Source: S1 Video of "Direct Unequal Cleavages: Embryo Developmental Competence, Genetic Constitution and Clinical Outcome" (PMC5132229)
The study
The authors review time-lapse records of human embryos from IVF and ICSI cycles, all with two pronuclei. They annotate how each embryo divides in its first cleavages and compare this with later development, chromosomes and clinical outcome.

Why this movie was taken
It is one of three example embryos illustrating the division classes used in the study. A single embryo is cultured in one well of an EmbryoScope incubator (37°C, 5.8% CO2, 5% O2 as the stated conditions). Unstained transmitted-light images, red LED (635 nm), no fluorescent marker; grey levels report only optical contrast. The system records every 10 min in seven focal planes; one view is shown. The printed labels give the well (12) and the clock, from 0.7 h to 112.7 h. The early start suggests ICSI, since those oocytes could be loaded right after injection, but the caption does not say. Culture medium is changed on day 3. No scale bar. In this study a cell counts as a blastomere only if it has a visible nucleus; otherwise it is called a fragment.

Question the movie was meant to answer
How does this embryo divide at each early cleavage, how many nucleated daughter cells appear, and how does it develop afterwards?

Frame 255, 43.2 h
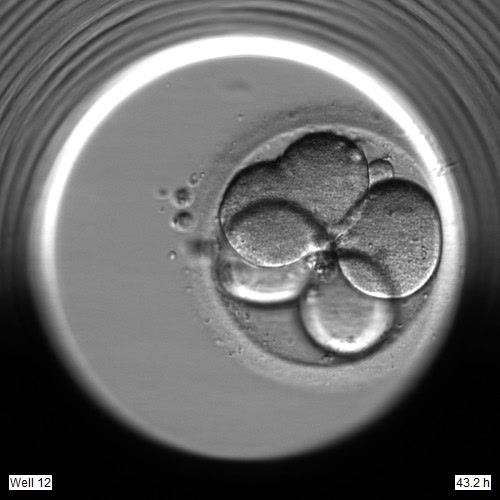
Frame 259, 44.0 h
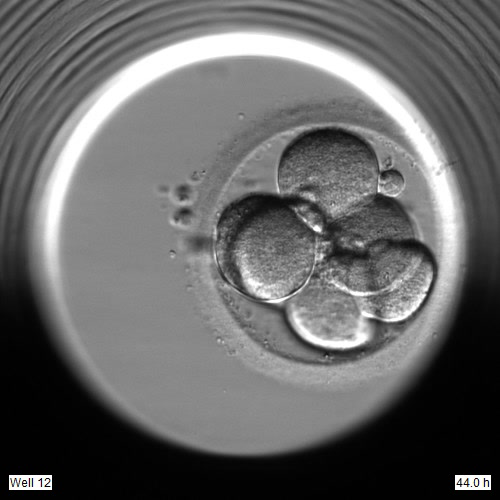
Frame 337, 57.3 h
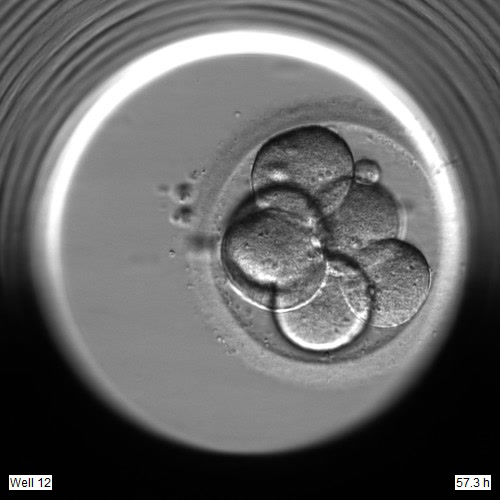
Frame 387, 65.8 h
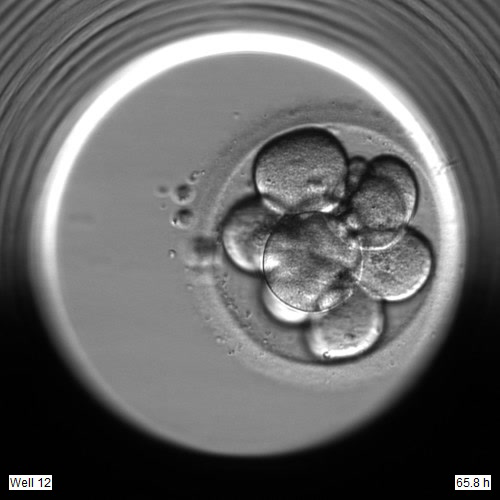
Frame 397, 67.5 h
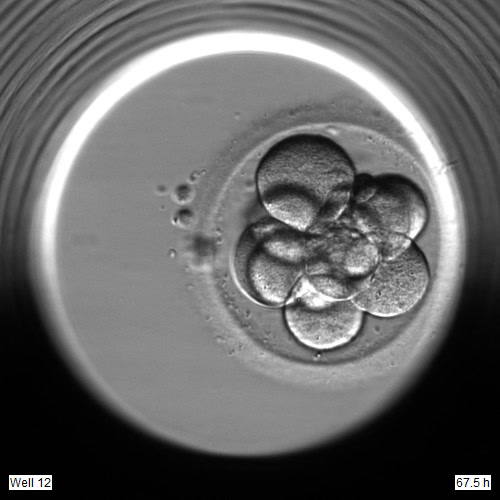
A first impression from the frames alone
Third-round delay separates sister cells, not the three founder lineages. Seen, combining the lineage in the notes: the third cell divides at 43.2-43.6 h and leaves two daughters on its own side. One of them, just below the polar body, divides at 65.1-65.5 h. Its sister, the large outer cell, divides only at 72.7-73.0 h. The largest founder likewise gives the cell beside the polar body, which never clearly divides, and a stacked cell that divides at 63.7 or 67.5 h. Inference: if a three-way first mitosis alone set chromosome content, bipolar second divisions should give sisters with similar karyotypes and clocks. Early/late splits within pairs point to fresh mis-segregation in the second mitosis, unequal inheritance of cytoplasm or centrosomes, or one damaged nucleus per pair. The notes treat the spread as embryo-wide and blame the first cleavage.

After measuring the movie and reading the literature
One late cell, not a sister-splitting rule
In one human embryo that split straight into three cells, one of three sister pairs divided about eight hours apart and the other two probably about two hours apart, so this movie does not show that delay generally separates sisters rather than founder lineages.

The test the claim most needs, chromosome content of known sisters, cannot be run on one unstained focal plane, and the timing test that can be run came out against it. A large early/late split is present in 1 of 3 sister pairs, or 2 of 3 if an uncertain identity is swapped.

A human zygote divides into three cells at about 29.5-29.9 h. Each divides in two at 42.5-43.6 h. The first reader proposed that delay in the next round separates sisters, pointing to new errors at the second mitosis.

The main example is right. Of the two daughters of the founder below the polar body, one divides at 65.0 h and the other at 72.8 h. Both can be followed from birth, so the 7.9 h gap is sound.

The second example is wrong in part. The top cell, said never clearly to divide, changes at about 68.6 h: local movement peaks while its neighbours are quiet, one outline becomes two, and the fitted radius falls from about 50 to 43-45 and then 41 pixels. Equal halves predict about 40, so the early shrinkage is smaller than expected, and I saw no furrow; division along the viewing axis is an inference. Its sister is probably the left-stack cell dividing at 66.7 h, held at about 80%.

Sister gaps are then 2.0, 1.9 and 7.9 h, against founder means of 21.9, 24.2 and 25.5 h (p = 0.62; real pairing 10th of 15). Swapping the left-stack cells gives 1.0, 5.0 and 7.9 h (p = 0.77). Three pairs cannot establish either a sister rule or a founder rule.

The one sister pair I could trace in the other movies, in S3, is about 2 h apart. The nearest paper I opened, PMC5081708, reports unequal sister cycles with mean gaps up to 6.7 h in the cycle of 4-cell blastomeres and wider in the next. So 7.9 h is large for the earlier cycle but does not need a new kind of cause. The late cell is the smallest, at roughly 70-80% of its sister's volume, though the other cells do not follow size. Its irregular division could equally reflect a nuclear defect. Neither cause was tested.

The source paper mentions delayed daughters of such cleavages and says this embryo reached 9 cells, without sister timing; Figs 1 and 3 and S2 Fig hold only cohort rates. In another embryo, a three-way first division left three groups of cells with identical or related profiles, which speaks against routine new errors. What remains is one late cell in one embryo, within a known pattern.

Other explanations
1. A general early/late split within sister pairs from new errors at the second mitosis. For: 1 of 3 pairs (2 of 3 if swapped). Against: no excess within pairs under either lineage; A1 appears to divide. Needs single-cell sequencing or a DNA marker; not possible here. About 10%.
2. Founder chromosome content sets the clock. For: C cleaves first in round two, and C1 first in round three; founder means 21.9, 24.2, 25.5 h. Against: p=0.62 with B2's 29.4 h inside founder B. Three pairs cannot test it. About 10%.
3. Smaller cytoplasm slows B2. For: 69-81% of B1's volume. Against: cycle length does not follow size in the others (C2, second smallest, 22.9 h; A1, among the largest, 25.2 h). Part cause for B2 alone, about 40%.
4. Nuclear defect in B2. No clear abnormal nucleus in one plane at frames 269-377, which is not a test; its division at 429-445 looks irregular and may leave a small third body, not countable because of overlap. About 30% for B2. Rivals 3 and 4 can both hold.
5. Lineage error. About 5% for B1/B2, about 20% for A2/C1.

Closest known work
Nearest, PMC5081708 (opened): cycle lengths of individual blastomeres traced by genealogy in human embryos. Table 3 sister means differ by about 0.6-6.7 h in the cycle of 4-cell blastomeres and about 1-9 h in the next, with SD up to 12.5 h; it states that inequality of sister cycles structures cleavage timing. It gives group means, not the distribution of gaps in individual pairs. Same: unequal sister cycles. Differs: two-way first cleavages. Left as new: a single sister pair traced after a three-way first cleavage, with a 7.9 h gap.
PMC5575028 (opened by passages): an embryo with a three-way first division contained three groups of cells with identical or related profiles; segregation was normal apart from the abnormal mitoses. Same: founder clones. Differs: no sister timing.
PMC5132229 (source): delayed daughters mentioned, no sister analysis.
Abstracts only: PMC11151110, bigger 2-cell blastomere divides first; PMC9174281, asynchrony at 4-8 cells and outcome; PMC9528162, bovine multipolar zygotic division.

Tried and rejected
Whole-field frame differences mix rotation and the 397-399 jump; replaced by region traces. First fit script failed; a check fits kept for B1/B2, rejected for C1 at 281 and the top cell at 415-469; top cell refitted with overlays. Pairing test, both left-stack assignments, and A1 as undivided: no within-pair excess. Fourth-round divisions to 112.7 h viewed, not traced. Not runnable: seven focal planes, karyotypes, a cohort of three-way cleavages.

